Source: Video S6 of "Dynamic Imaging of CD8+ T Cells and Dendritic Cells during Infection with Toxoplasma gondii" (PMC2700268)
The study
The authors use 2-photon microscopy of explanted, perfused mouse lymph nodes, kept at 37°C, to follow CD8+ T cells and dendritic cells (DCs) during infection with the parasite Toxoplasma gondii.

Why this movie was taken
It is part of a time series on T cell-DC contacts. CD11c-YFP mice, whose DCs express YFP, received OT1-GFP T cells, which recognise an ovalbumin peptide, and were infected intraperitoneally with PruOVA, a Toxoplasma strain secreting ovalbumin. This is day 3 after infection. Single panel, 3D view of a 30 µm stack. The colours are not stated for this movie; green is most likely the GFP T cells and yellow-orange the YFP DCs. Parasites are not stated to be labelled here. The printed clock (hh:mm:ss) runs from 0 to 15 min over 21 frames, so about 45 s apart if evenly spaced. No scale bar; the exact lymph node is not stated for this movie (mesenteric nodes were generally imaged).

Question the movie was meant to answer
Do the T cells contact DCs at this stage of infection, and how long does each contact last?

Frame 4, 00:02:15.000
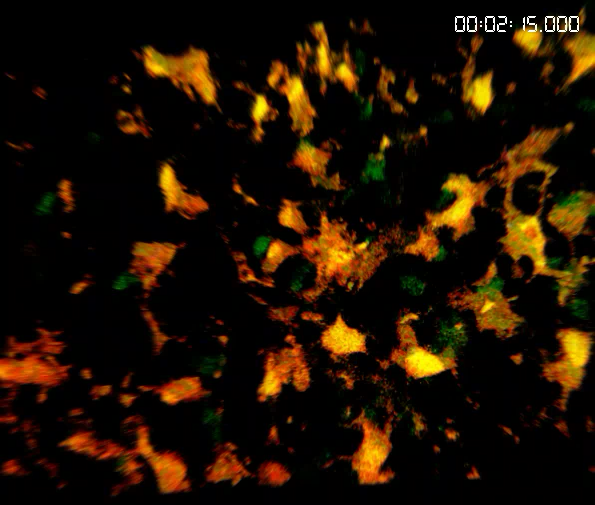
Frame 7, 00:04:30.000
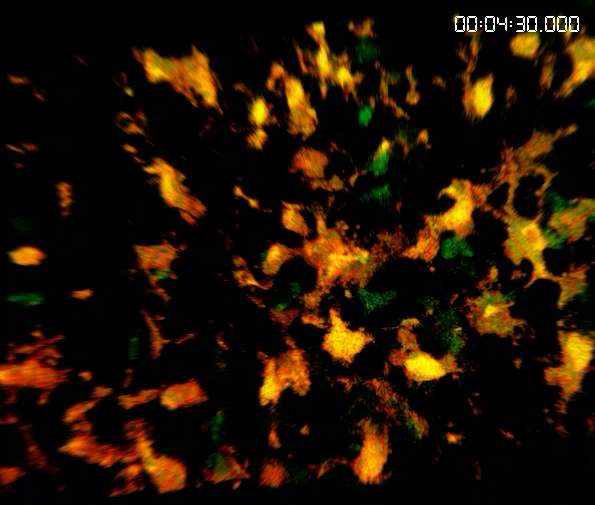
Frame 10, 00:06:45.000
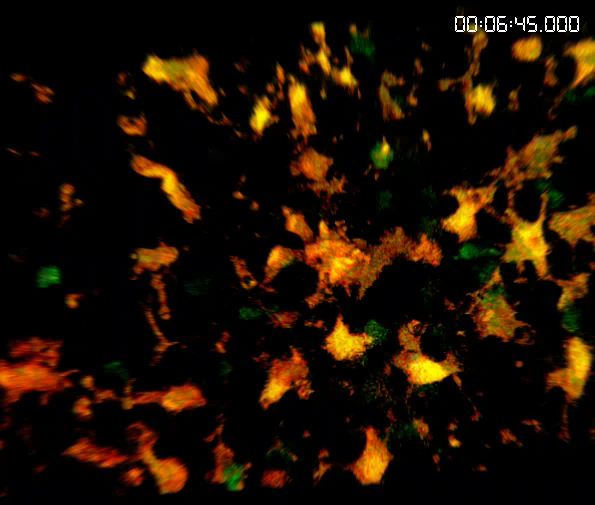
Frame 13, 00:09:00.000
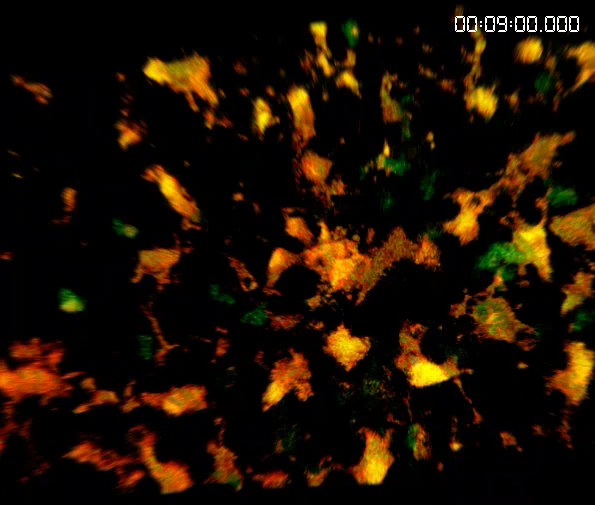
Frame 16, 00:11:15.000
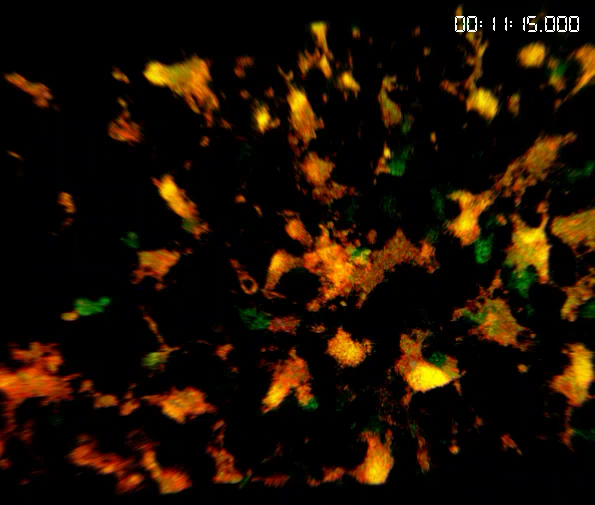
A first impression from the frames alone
DC processes break, and one relinks, while T cells occupy or pass the same sites. In the frames, GFP T cell signal sits beneath the bridge joining the curved DC to the central cluster from about frame 2. The bridge thins by frame 8 and is broken by frame 9, just before that T cell stretches away. The left arm of the branched DC's loop is lost by frame 12, as two T cells press in at its base. The link upward returns near frame 18, when T cell signal lies along that shoulder. Inference: crawling T cells may sever, displace or draw out thin DC processes, so the scanned surface would be partly shaped by the scanners. Alternatives are coincidence in a crowded tissue, or processes slipping out of the stack with the slow drift.

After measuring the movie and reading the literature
Dendritic cell arms vanish in a field-wide change
Two thin dendritic-cell connections really do fade in the projected movie, but they fade during or just after a moment when thin dendritic-cell signal is lost across most of the field, and only 4 of 23 breaks had a T cell close by, about what chance gives.

First, what could not be settled: the movie is a rendering, so whether the lost dendritic cell (DC) processes lie just outside the stack cannot be checked without raw z-planes. One prediction of a depth shift, a matching burst of newly appearing signal, was not met. Cause therefore remains inferred.

What is seen: DCs form a loose mesh that T cells crawl through, and both named threads do part in the projection. After drift correction, the bridge's weakest point falls from 134-186 (frames 1-7) to 14 by frame 10, and the left loop arm falls from over 100 to 16 by frame 12. The relink is weaker, 78 at frame 18 and 26 by frame 21.

The T-cell account fits one of the two breaks. A T cell touches the bridge but is leaving when the last strand goes. At the arm, T cells press on the cell body 27-33 px below the gap, and regrowth from above starts by frame 14, before T signal arrives. A third link, the foot at lower right, vanishes at frame 11 and returns at frame 18, like the arm.

The whole field changed at the same time. Thin-signal loss peaks at frames 8-10 in 8 of 12 tiles, including far from T cells. Sideways drift speeds up and frame similarity is lowest then. With 6 µm plane spacing, a small shift could remove fine processes. Against this, gains rose only 1.10-1.24 fold and a divergence fit was inconclusive, so ordinary DC remodelling is a close rival.

Across S6, 4 of 23 splits had a T cell within 10 px, against 4.9 expected by chance (p 0.78). At 15 px it is 10 of 23 against 7.0 (p 0.10), and at 20 px 13 of 23 against 9.1 (p 0.07). Pixel tests agree: nothing at 6 px, a slight lean at 20 px, p 0.05. Planted effects of 10-20% are recovered but 2-5% is borderline, so a small effect remains possible. S2, which displays no T cells, splits at a similar rate, with an assumed frame interval.

The source passages and figures I examined use S6 for contact duration only. The nearest opened paper already describes DC dendrites as rapidly protruding and retracting. I conclude that the breaks are visible in this one field, but that severing by T cells is not supported. A field-wide change plus ordinary DC movement is enough.

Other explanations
T cells sever, push or draw out processes, about 8%. The needed test is whether breaks lie nearer T cells than chance. Event level: within 10 px 4 of 23 events against 4.9 for spatially shifted T cells (p 0.78); within 15 px 10 of 23 against 7.0 (p 0.10); within 20 px 13 of 23 against 9.1 (p 0.07). Pixel level: no excess at 6 px (0.087 vs 0.090, p 0.53) or 12 px (0.188 vs 0.163, p 0.18), slight at 20 px (0.343 vs 0.287, p 0.05). FOR it: every comparison at 15-20 px leans positive, though untreated for multiple testing and wider than contact; the time-shift null at 12-20 px pixel level was also exceeded or nearly (0.188 vs 0.136-0.168; 0.343 vs 0.256-0.311); a T cell does touch the bridge. AGAINST: no excess at contact range; the arm's T cells are 27-33 px away. Sensitivity: planted loss of 10-20% of thin patches beside T cells was detected, 2-5% borderline. A small effect is not excluded.
Spontaneous DC remodelling alone, about 35% as dominant cause. FOR: S2 splits at 0.28-0.42 per 10^4 DC px per min against 0.26-0.31 in S6 (45 s interval assumed for S2, scales differ); loss bursts without a matching gain also occur in S5 (3.03 times median near its end). AGAINST: does not naturally explain synchrony in 8 of 12 tiles.
GFP bleed-through faking the f18 relink, about 10%: isolated T cells have mean red 2-27 but maxima to 80.
Bleaching or display scaling, about 3%: bright percentiles fell about 2-7% and bright bodies at most about 10%.
Unlabelled endogenous cells moving processes: untestable here.

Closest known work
Nearest opened: PMC4865483 (passages), a review stating that DC dendrites in lymph node show rapid protrusions and retractions and are not a stable scaffold, with 'push and shove' from surrounding cells. Same: DC processes turn over where T cells crawl. Differs: no T-cell severing in the passages read. Left as new: only the unsupported severing idea.
PMC3556784 (passages): CLEC-2/podoplanin drives DC protrusions over minutes. Same: intrinsic protrusion dynamics. Differs: cultured DCs for protrusions, stromal cue.
PMC4334969 (passages): uncontrolled global drift is a major problem in live-tissue imaging. Same: artefact class. Differs: cell tracks, not process continuity.
PMC2700268: source, opened.
Searches showed no title or abstract opening reporting T cells breaking DC processes; openly licensed literature only.

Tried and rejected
Loss and gain pixels against T masks at 6, 12, 20 px, lags -2, 0, +2, with time-shift, spatial-shift and stable-process comparisons: no contact-range link for losses; gains, a proxy for relinking, showed no enrichment (p 0.76-0.97 against spatial shifts except where equal to these limits). Event-level permutation: no contact-range excess; counts within 10 px are 4 of 23, or 7 of 23 by a check's looser rounding, uncropped mask and window, against 21% for the same sites at all times. Loss/gain burst test in S2 and S5: a burst is not unique to S6. Divergence fit for a z-step: inconclusive. Right-arm path metric read 0 throughout, end points misplaced, discarded. A first run of the event test failed on a syntax error. Bleaching or scaling rejected.

